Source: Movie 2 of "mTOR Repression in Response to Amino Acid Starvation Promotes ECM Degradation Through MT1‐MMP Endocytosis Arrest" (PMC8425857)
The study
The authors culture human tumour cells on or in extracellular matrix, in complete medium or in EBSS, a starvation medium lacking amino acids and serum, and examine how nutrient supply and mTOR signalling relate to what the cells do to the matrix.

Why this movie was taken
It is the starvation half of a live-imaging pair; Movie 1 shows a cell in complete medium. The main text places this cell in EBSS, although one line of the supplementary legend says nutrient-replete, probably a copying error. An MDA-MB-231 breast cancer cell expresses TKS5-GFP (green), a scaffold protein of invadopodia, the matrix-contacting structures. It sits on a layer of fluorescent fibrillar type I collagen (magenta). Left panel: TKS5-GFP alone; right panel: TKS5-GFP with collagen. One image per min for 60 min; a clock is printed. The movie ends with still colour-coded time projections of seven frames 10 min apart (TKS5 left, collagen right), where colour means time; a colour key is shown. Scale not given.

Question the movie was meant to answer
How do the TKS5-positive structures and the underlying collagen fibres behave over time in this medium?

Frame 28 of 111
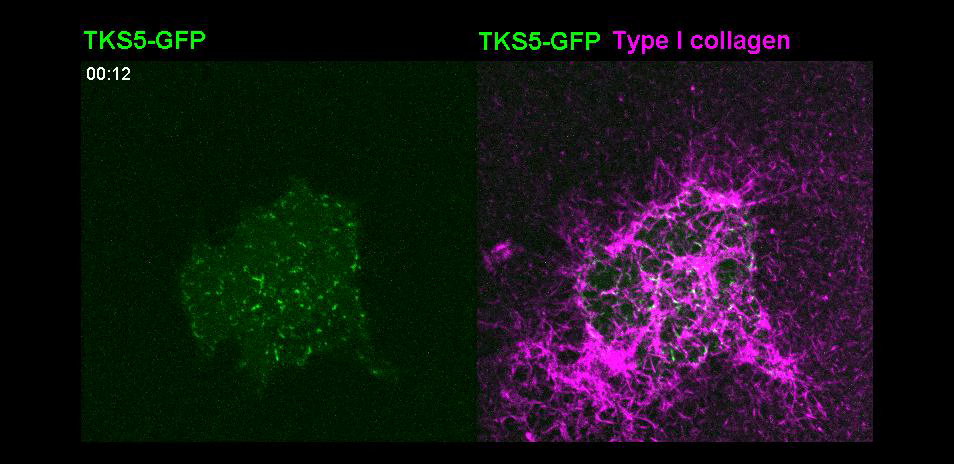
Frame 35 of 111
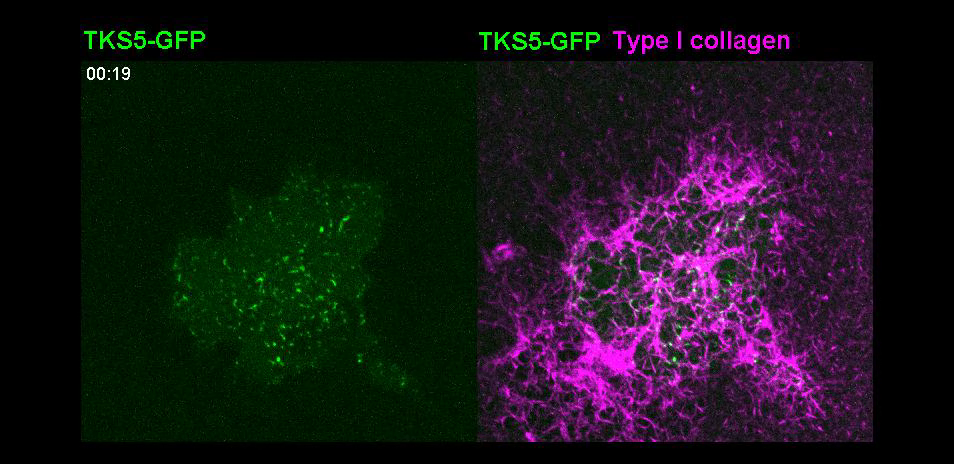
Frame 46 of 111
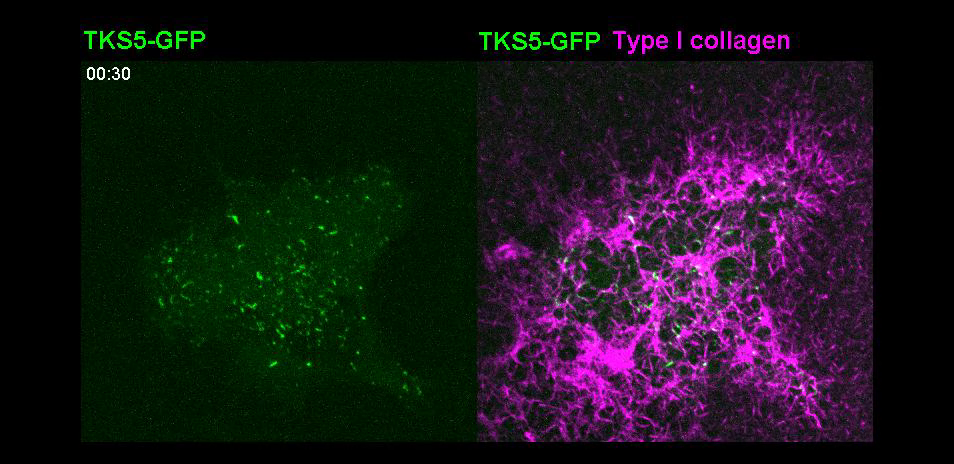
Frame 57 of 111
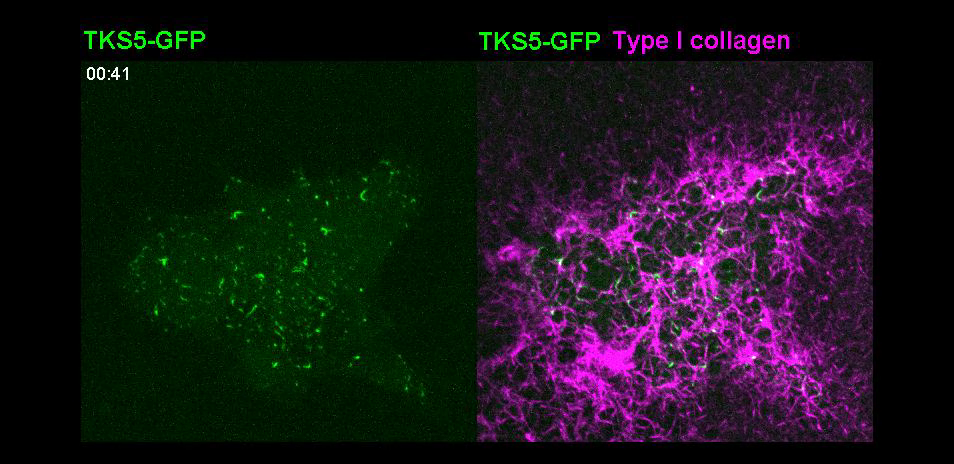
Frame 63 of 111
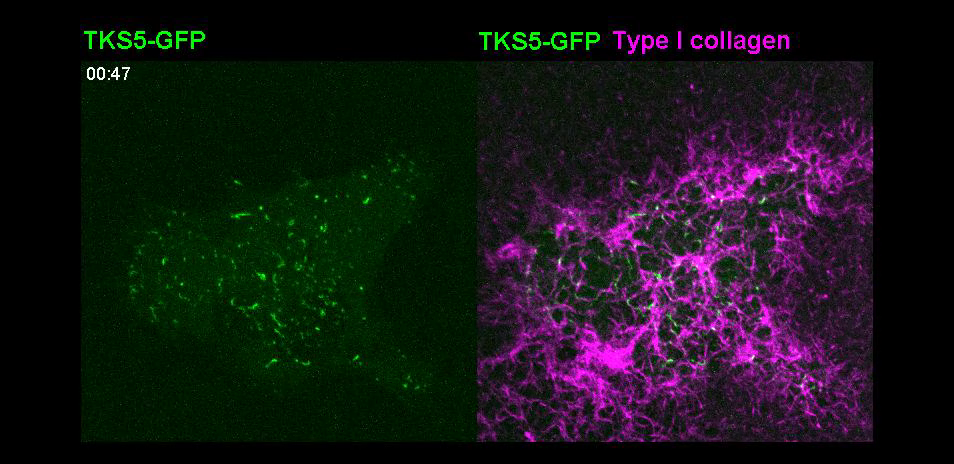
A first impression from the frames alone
A TKS5 bar pivots and changes length about a fixed point for nearly an hour. Seen: the lower-rim contact is found at the same place through the series, now a dot, now a bar, now hooked, and lying at different angles, while the surrounding fibres barely move. TKS5 is generally treated as the stable scaffold of an invadopodium, so reorientation of the TKS5 structure itself about an anchor is unusual. Inference: a small persistent core (adhesion, clathrin-coated structure or membrane patch) may repeatedly nucleate a short TKS5/actin arm that probes neighbouring fibres but does not extend along them. One image per minute may undersample faster cycles.

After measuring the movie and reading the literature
Anchored invadopodium marker changes direction while staying put
In one starved breast cancer cell, a spot of the invadopodium protein TKS5 stays in one place for 54 minutes while a short arm attached to it often points in a new direction a minute later, although the paper describes these structures as mostly static.

One contact, in the one starved cell filmed on collagen, clearly shows this; three more in that cell show it weakly. Tests that would name a cause (faster imaging, actin or AP-2 label, Arp2/3 inhibition) cannot be run on these data.

The paper calls TKS5 structures in starved cells fragmented and mostly static. For position that holds; for direction, at least one contact differs. At the lower rim a TKS5 spot is present in 54 of 54 frames, 28 to 81, within about 2 pixels, while its outline changes from dot to bar to hook. One point lies 0.70 pixels from all 33 elongated shapes, against 1.72 +/- 0.16 with shuffled angles, and near one end. Direction changes by 36 degrees per minute on average; 43% of steps exceed 45 degrees, against 0-8% in control contacts. Control bars also have a fixed end, so the distinctive feature is a fixed end together with large turning. The turning is not uniform: arms favour one sector, and weak memory of angle cannot be excluded.

Spots do not stretch together within frames. Long bars are single-peaked and carry more total TKS5, with unchanged peak brightness, which favours an arm on a core, though a rod tipping through focus would keep its peak too.

The upper-left contact is weaker, at 20 degrees per minute, and is gone after about frame 72. Only 3 of 22 bright long tracks turn more than 30 degrees per minute.

The interpretation is partly supported. A persistent core with a changeable arm fits. 'Probing fibres' gains no support: arms align with collagen no better than chance when collagen is taken from other frames. Bright TKS5 gives red even in the left panel, without collagen, so same-frame alignment is unusable and a thin turning fibre beneath the arm cannot be excluded.

Movie 1 shows fibre-aligned bows and Movie 3 fixed round puncta on gelatin; neither repeats the behaviour and neither is a matched test. A link to starvation is therefore untested.

The paper neither reports nor plots this in the figures opened; Fig. 1k's 10-min projection hides it. Known work describes TKS5 invadopodia elongating along and pushing fibres (PMC6814785) and filopodia sweeping about their base at 7-32 degrees per minute (PMC8960877), so the motion is ordinary for filopodia. What is left is TKS5 marking such an arm on a stable contact, which I did not find in a limited search.

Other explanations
1. A thin fibre turns under the contact and TKS5 coats it (about 18%). For: TKS5 normally follows fibres; where TKS5 brightens, red rises 30 levels in the collagen panel against 18 in the left panel, about 12 unexplained. Against: visible mesh fixed. Not excluded.
2. Separate short-lived contacts blinking beside a persistent dot (about 15%). For: 1-min sampling; two neighbouring spots do occur at (358,354), frames 37-44. Against: 0 of 19 bars double-peaked at this resolution, bars share an end.
3. A tethered vesicle or endosomal tubule, a rod tipping in and out of focus, or a dot smeared during acquisition (about 13%). For: constant peak with changing length suits a tipping rod; acquisition details for this movie were not found in the supplement passages. Against smear: signal is higher when long, and hooks occur.
4. Drift, whole-frame blur or compression (under 5%). Against: no common direction across about 25 spots per frame (R 0.01-0.43), control bars steady.

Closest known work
Nearest, PMC6814785 (passages opened): same cell line, TKS5-GFP on collagen, 1-h imaging; invadopodia live about 41 min, elongate along fibres at 0.15 um/min and push them. Differs: fibre-aligned bows, no end-anchored turning in the passages read.
Nearest in kind, PMC8960877 (opened): filopodia sweep about their base, 0.11-0.53 deg/s. Same: base-anchored sweeping arm. Differs: Lifeact filopodia, no TKS5. Its speeds amount to 7-32 deg/min, of the same order as the 36 deg/min seen here, so the motion itself is not unusual for a filopodium.
PMC10709148 (opened): cortactin-positive invadosomes detach and move away from fibrils; no pivot.
PMC7480108 (opened): dynamic elongated TKS5/FGD1 invadopodia; no pivot.
PMC7147113 (opened): SNX9, an invadopodial protein, in filopodia; no TKS5 hit in its text.
PMC8425857 (source): static puncta. Left as new: TKS5 itself marking an arm that turns on a stable anchor.

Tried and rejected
Frame-wide blur: rejected. Pivot about centre: rejected. Double-peaked bars: 0 of 19. Arm-collagen alignment: apparent in the same frame (0.75), absent with other-frame collagen, red leakage in the left panel. Chroma-blur simulation gave only 9.6 of the 30-level red rise and the left panel 18, so a co-moving fibre is not excluded. Measurements against my reading: control bars also show a fixed end; arm directions favour one sector; weak angle memory cannot be ruled out (p=0.08) and cos(2dtheta) stays at 0.13-0.18 for 3-10 min; contact (261,277) is long-lived but turns only 12 deg, 0.99 vs null 1.19 +/- 0.09; the upper-left contact vanishes before the stated end. Sustained one-way rotation not tested, since 1-min steps alias it.

